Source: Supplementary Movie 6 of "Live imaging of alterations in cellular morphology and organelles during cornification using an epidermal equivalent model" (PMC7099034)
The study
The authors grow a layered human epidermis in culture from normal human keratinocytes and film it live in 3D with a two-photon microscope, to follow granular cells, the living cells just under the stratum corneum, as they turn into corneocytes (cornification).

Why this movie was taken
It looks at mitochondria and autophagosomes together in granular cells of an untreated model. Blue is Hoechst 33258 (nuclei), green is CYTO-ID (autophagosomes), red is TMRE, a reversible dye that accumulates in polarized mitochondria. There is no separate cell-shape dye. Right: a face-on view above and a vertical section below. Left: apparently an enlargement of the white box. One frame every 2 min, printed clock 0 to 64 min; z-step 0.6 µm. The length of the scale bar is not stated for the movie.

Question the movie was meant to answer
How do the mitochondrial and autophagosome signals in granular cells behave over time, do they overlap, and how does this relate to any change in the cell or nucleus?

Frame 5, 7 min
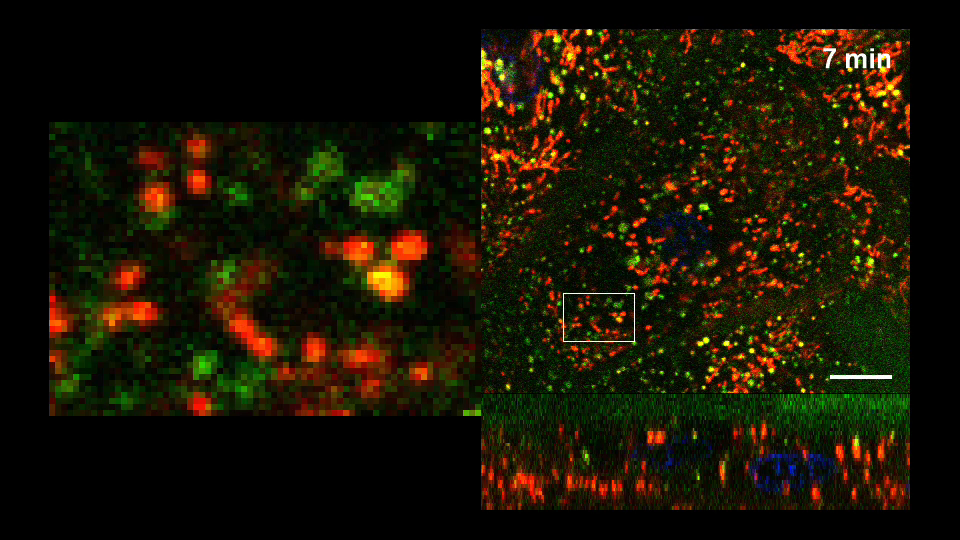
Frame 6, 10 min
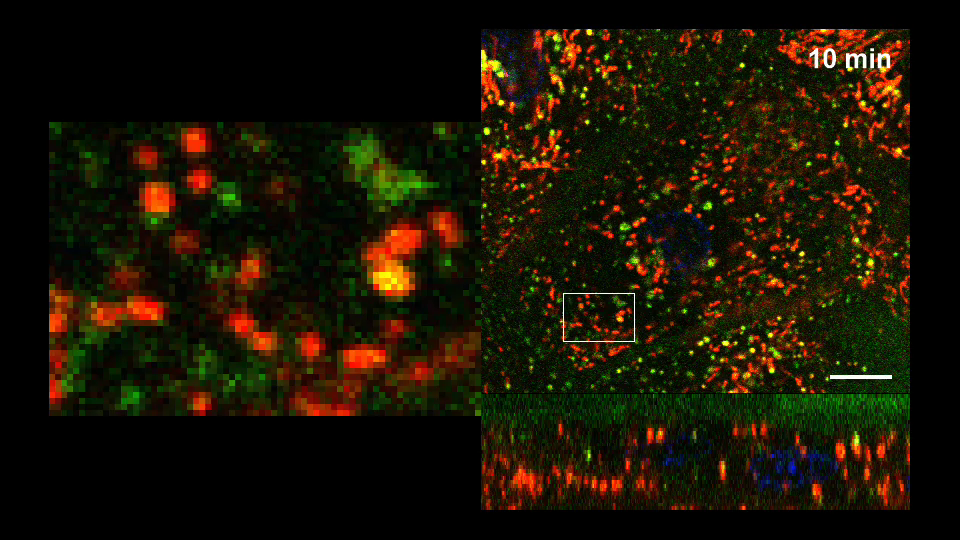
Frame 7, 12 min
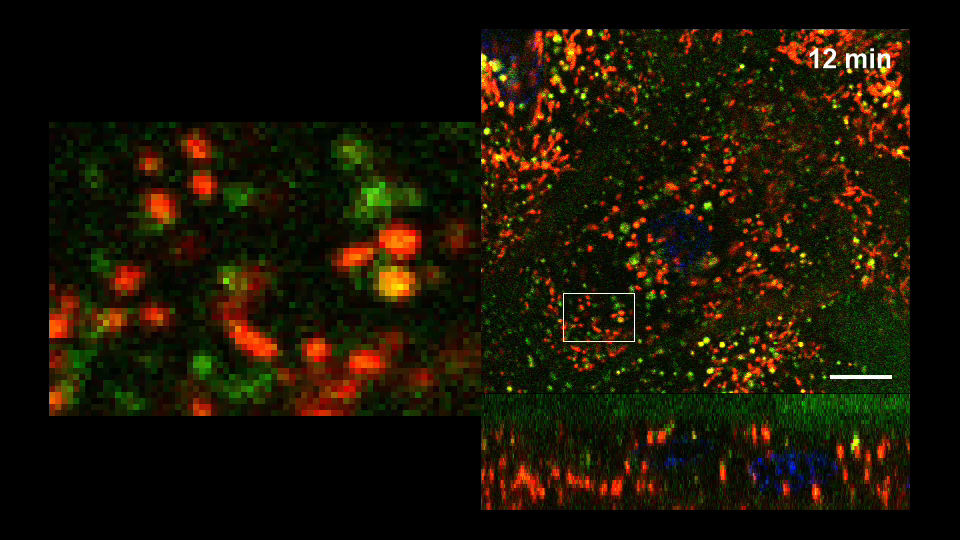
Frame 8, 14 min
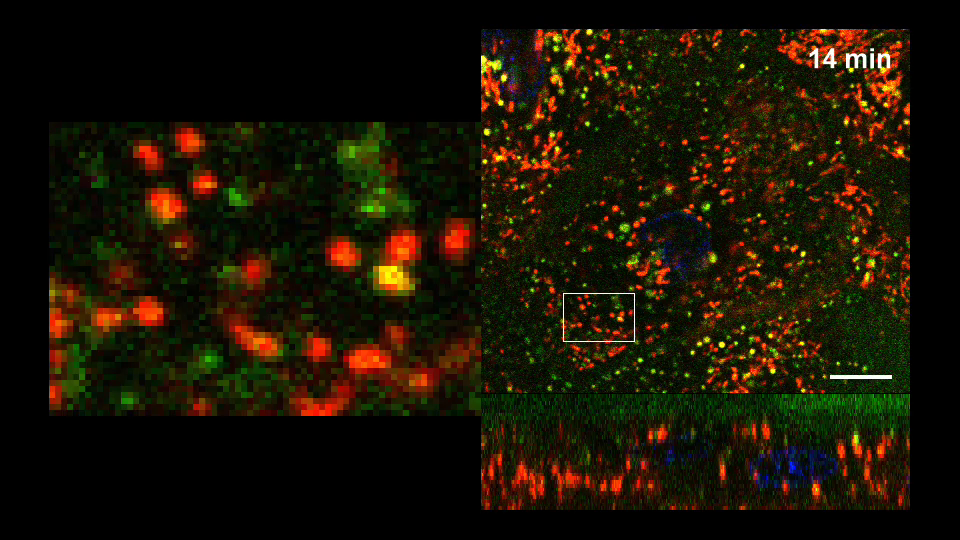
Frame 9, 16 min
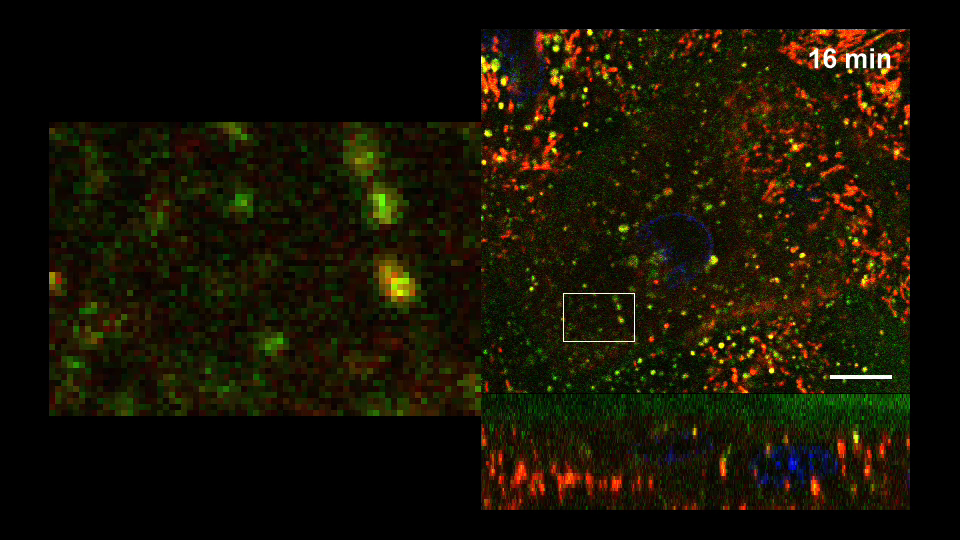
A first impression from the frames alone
Cell-wide mitochondrial depolarization within one 2-min interval, confined to a single cell. Seen: nearly every TMRE-positive rod in a wide cell is present at 14 min and gone at 16 min, leaving a haze, while adjacent cells stay bright. No rod returns in the next 48 min. The frames show no wave, perinuclear gradient or advance dimming of a subset. Inference: the trigger is global and fast, such as a calcium rise, permeability transition or plasma-membrane depolarization. Keratinocytes in lower layers are known to be gap-junction coupled, so confinement to one cell suggests that the dying cell is uncoupled or that neighbours lack competence. The step precedes every other large change except a possible slight sharpening of the nuclear outline.

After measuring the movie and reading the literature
Dying skin cell's mitochondria switch off together
In one skin cell about to become a dead surface cell, nearly all mitochondria not marked by autophagosome dye lost their charge-dependent stain within one 2-minute interval while neighbouring cells kept theirs, a step the source paper already reports and illustrates.

A granular skin cell about to become a corneocyte appears to switch off its mitochondria as one event. What this movie cannot test comes first: it has one such cell, frames 2 min apart, and no reporter of calcium, plasma-membrane potential, permeability transition or coupling. The trigger is therefore open.

What is seen is firm. At 14 min the charge-dependent red dye sits in rods and dots across the central cell; at 16 min most are gone. Red spot area drops from 7.55 to 1.44% after eight flat frames. Only 4 of 36 spots without green signal keep half their contrast, against 43 of 48 in three neighbouring areas. One of those areas, upper left, was already dimming and is a weak control. Inner, middle and outer parts of the cell lose dye equally, and nothing dims beforehand. The loss lies over the cell, which rules out bleaching or a global focus change.

Three details refine the first reading. Spots associated with autophagosome signal are partly spared (22 of 55). Red spots later inside the old outline lie beside the deeper right-hand cell, and are probably that cell. A haze rises evenly across the cell as the spots vanish and drains in about 10 min, although part of the rise also occurs off the cell. This fits dye leaving mitochondria for the cytosol. The nucleus swells afterwards and is flat from 32 min.

Other movies support this in part. With MBG, part of another cell loses its spots in one 1.5-min step while its neighbour is steady; over a wider region 53 of 93 spots persist. With MTR, a retained dye, spots only dim, and the deep layers dim too. So the organelles probably remain and lose their charge.

This is what the authors report. They state that TMRE signals not overlapping autophagosomes rapidly disappear as the cell changes shape, use MTR to argue for depolarization, and plot nine regions dropping together in Fig. 4e. Fig. 4a is this same inset at 12 and 16 min, representative of 17 cells. Their scheme lists depolarization as step 2, and a control shows each dye's response. Supplementary Figs 1-3 add only static views.

What is left over is the neighbour count, the lack of a gradient and the haze, in one cell. Confinement is not surprising: calcium rises in the uppermost mouse granular cells also stay within single cells. That the dying cell is uncoupled is speculation. The observation is sound, depolarization is very likely, and the result is already in the paper.

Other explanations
1) Plasma-membrane depolarization or leak first, TMRE leaving secondarily. For: TMRE depends on both potentials. Against: haze appears as spots vanish and drains over about 10 min, as if the membrane still held dye (inference; the haze is partly non-specific). No membrane-potential test. 0.2 as a contributing cause, not exclusive of the best explanation.
2) Mitochondria leave plane or volume. For: the plane changes somewhat at 16 min, since the deeper right-hand cell comes into view. Against: green puncta stay in place, red bright area also falls in the upper section over the cell (4.1 to 2.2%, though other regions dip too), even haze, retained dye persists in Movie 7. 0.05.
3) Bleaching, focus or display artefact. Against: neighbours keep 43 of 48 spots. 0.01.
4) Degradation by autophagy within 2 min. Against: green-negative spots are the ones lost; MTR retained. 0.02.
5) Uncoupling explains confinement. Untested. Calcium rises in mouse uppermost granular cells also stay in single cells. Cannot tell.

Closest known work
PMC7099034 (opened; source) is the nearest: same event, movie and interpretation. Left as new: only the neighbour spot count, the absence of a gradient at 2 min, and the transient haze, in one cell.
PMC5919969 (opened, passages): mouse, calcium rise in uppermost granular cells at single-cell level, about 40 min, not spreading to adjacent cells, before cornification. Same one-cell confinement; calcium, not mitochondrial potential.
PMC10744242 (opened, passages): corneoptosis review; about 60 min calcium elevation then immediate acidification; cites the source paper and NIX work. No potential timing in the passages read.
PMC8909909 (not opened): BNIP3L/NIX mitophagy in reconstructed epidermis. PMC7602205 (not opened): connexins in differentiating keratinocytes.

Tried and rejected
Wave or perinuclear gradient: none in TMRE or MBG x/y order (rho 0.08, -0.13), at these frame rates. Advance dimming: none. Haze as spill from the bright right-hand cell: rejected, rise is even across bands. Return of red spots in the outline: read as the adjoining deeper cell, from position. Brightening of the right-hand deeper cell at 16 min (3.60 to 7.64%): its nucleus comes into view, so focus or height, not dye uptake. Vertical section as evidence of confinement: dropped, other regions dip too. Literature searches for mitochondrial potential loss in cornification returned the source paper as the nearest.

